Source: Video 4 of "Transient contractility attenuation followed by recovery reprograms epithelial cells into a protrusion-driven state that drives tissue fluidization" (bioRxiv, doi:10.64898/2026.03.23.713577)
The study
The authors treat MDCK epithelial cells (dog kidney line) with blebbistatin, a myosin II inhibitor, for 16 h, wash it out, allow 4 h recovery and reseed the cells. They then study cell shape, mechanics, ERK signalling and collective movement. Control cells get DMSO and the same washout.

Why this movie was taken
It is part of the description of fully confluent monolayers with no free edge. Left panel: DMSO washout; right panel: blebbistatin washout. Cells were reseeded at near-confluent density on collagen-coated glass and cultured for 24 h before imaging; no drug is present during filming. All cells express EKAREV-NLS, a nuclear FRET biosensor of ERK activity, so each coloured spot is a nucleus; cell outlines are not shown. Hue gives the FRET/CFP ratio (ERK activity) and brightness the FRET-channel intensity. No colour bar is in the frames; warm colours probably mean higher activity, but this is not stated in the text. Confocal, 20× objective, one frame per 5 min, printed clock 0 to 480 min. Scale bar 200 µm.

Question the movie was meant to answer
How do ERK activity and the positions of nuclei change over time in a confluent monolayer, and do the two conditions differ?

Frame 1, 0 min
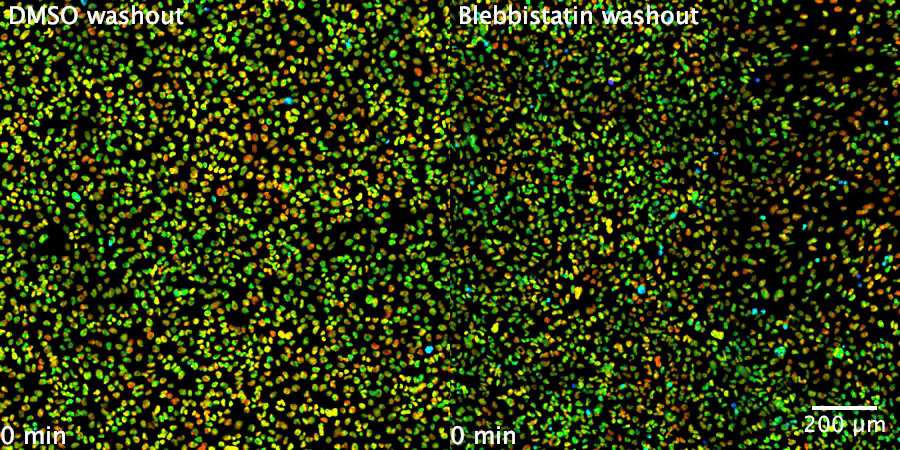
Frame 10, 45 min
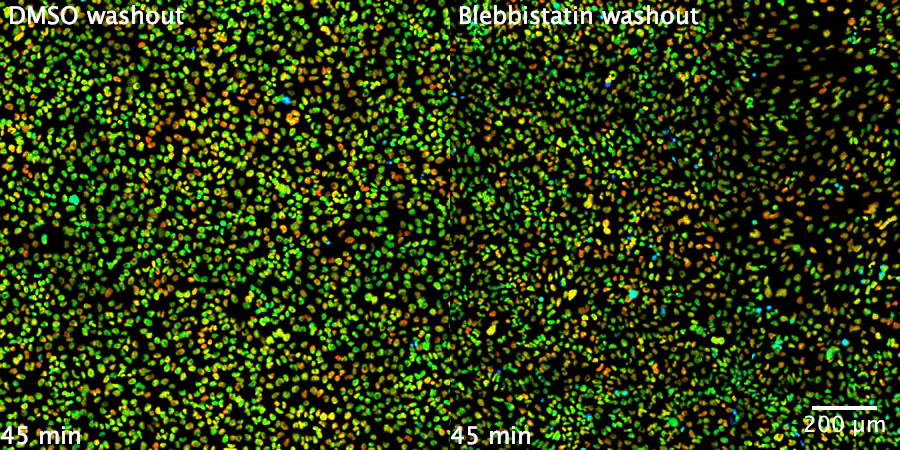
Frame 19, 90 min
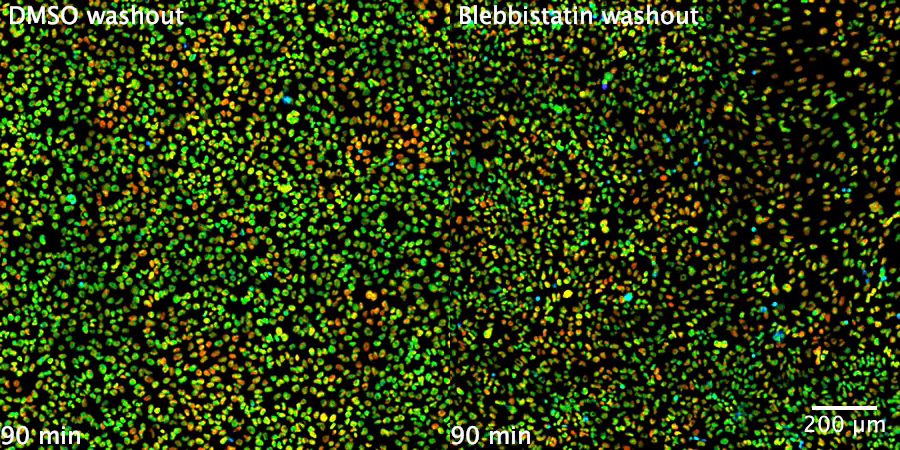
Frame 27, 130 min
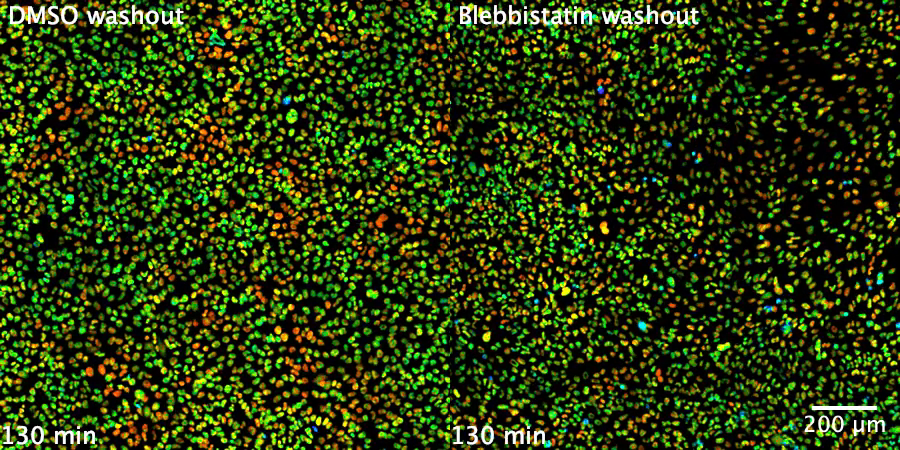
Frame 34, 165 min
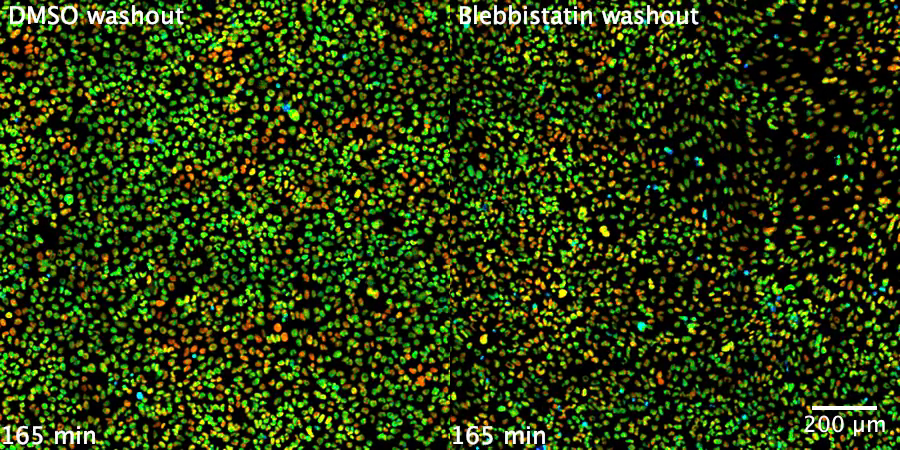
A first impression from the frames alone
Opposed streams in a confluent treated sheet develop into a circulation, a day or more after drug removal. Treated cells are already flowing in the first frames and keep coherent directions over about 200-300 µm for hours. Early neighbouring streams run in opposite directions along the inner margin of the sparse region. Later the cells turn below it, climb its outer side and cross its upper part. Blebbistatin was removed before 4 h recovery, reseeding and 24 h culture, so a lasting fluid-like state is a candidate mechanical memory. Persistent counter-streaming with low damping suggests weak friction with neighbours or substrate, or long-lived polarity. Uneven seeding could also drive it.

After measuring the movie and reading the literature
Drug-primed cell sheet flows in opposing streams
In one filmed field, a kidney cell sheet that had a myosin-blocking drug washed out more than a day earlier flows in broad, opposing streams that curl into one swirl; the authors already report the lasting flow, and the swirl is no stronger than chance allows for such a smooth flow.

What could not be tested comes first. The proposed refutation, treated sheets seeded evenly or control sheets with the same density gradient, is not among the movies. The test for a special circulation came out against it.

Confluent epithelial sheets normally jam: cells jiggle but keep their places. The control sheet does so here. The treated sheet, over a day after blebbistatin was removed, streams. In this one field nuclei move at a median 21 µm/h against 7 in control, near full speed from the first hour. Directions stay correlated for hours (0.65 after 2 h, control 0.13), fading by 6 h, and over about 225 µm. Streams run in opposite directions, and around a point near the initially sparse region a counter-clockwise circulation strengthens: its index rises from 0.23 to about 0.8, with the left side going down at 24 µm/h and the right side up at 19. It belongs to the flow field; 0 of 302 tracers completed an orbit.

Random flow fields with the same spectrum swirl as strongly (p=0.13 to 0.28). The other large treated field, Video 3, has broad persistent domains but no clear single swirl, and antiparallel pairs are no commoner than in its control (9% vs 8%). In the small fields of Videos 5-7 treated cells are faster in 2 of 3, but their directions last clearly longer in none. Drift weakens that test; it still does not help the claim.

Uneven seeding is probably not the main driver. Flow direction hardly follows the density slope and rotation is about twice divergence; at equal local density treated cells are 2.5 to 5.5 times faster. Early speed is higher where density is low, and a later inward drift accompanies the swirl, so density may contribute.

The paper already reports the core with N=3: coherent flow lasting hours, domains that emerge, reorganise and dissipate, longer correlation length, superdiffusive motion, and density matching. Fig 4A shows opposed domains. I found no circulation described in the passages read. Swirls in confluent sheets are known, and the source credits an earlier washout study.

On mechanism, nothing here shows the cause. Weak substrate friction fits poorly with higher adhesion and traction; persistent protrusive polarity is the paper's inference. Trypsin resistance is gone by Day 2, so memory may be short.

Verdict: a real flow, already in the paper; the swirl is one unreplicated example within chance. Low interest.

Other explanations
1. Uneven seeding as main cause: about 10%, possibly more as a contributor to the swirl's position. The decisive test, uniformly seeded treated sheets or control sheets with the same gradient, cannot be run on these movies. For: density CV 0.14-0.20 treated vs 0.09-0.11 control; swirl sits near the sparse patch; hourly speed correlates with low density early (r -0.27 to -0.33, hours 1-3); an inward component of 7-10 µm/h accompanies the swirl in hours 5-8. Against: flow direction is nearly unrelated to the density slope (downhill cosine -0.05 to 0.13; sideways 0.63-0.73, random 0.64); rms vorticity 0.13-0.16 vs divergence 0.08-0.10 per h; matched-density speeds (paper Fig 4E,F,J).
2. Lower mean density alone: under 5%. Counts were near equal at time 0 (1029 vs 1004 per mm2) with fivefold different hourly mean-vector speed.
3. Stage drift or tracking error: under 1%. Opposite directions in one frame; positive control passed.
4. A vortex anchored by the sparse patch or of fixed handedness: about 4%. For: same sense for 8 h, index rises. Against: p=0.13-0.28; Video 3 treated mean vorticity about 0; mixed signs in Videos 6 and 7.

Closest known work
Source preprint (opened): same phenomenon; what it lacks is a description of this one circulation and a flow-versus-density-slope test. 
Nearest other paper opened: PMC11023523 (passages), confluent HaCaT sheets after serum activation form vortex-antivortex pairs that annihilate into long-range order; same ingredient, different cells and trigger. 
PMC7075903 (opened, passages): persistent motility plus sheet elasticity suffices for swirl-like correlations; corneal cells, no drug. 
PMC9371707 (opened, passages): keratinocyte sheet flow on quiescence exit; blebbistatin present there reduces speed. 
Direct precedent not opened: Thiagarajan et al. 2022, iScience 25:105053 (source ref 22), credited by the source with blebbistatin-washout flows; not found by search. 
PMC12866692, PMC13469578: openings in search results only. 
Left as new: nothing established; only an unreplicated description of one swirl beside a sparse patch.

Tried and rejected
Density-driven flow as main cause: not supported, not excluded as a contributor. Exceptional vortex: not distinguishable from equal-spectrum random fields. Fixed handedness: inconsistent. Closed orbits: 0 of 302 tracers. More counter-streaming in treated than control: not shown in Video 3 (9% vs 8%) and not comparable in Video 4. Longer persistence in Videos 5-7: not shown. Limits: Video 3 directions come from hue under white arrows and gray nuclei; my nuclear counts come from a compressed movie and are below the paper's Fig S4C for both conditions, clearly so for control, so are only relative.

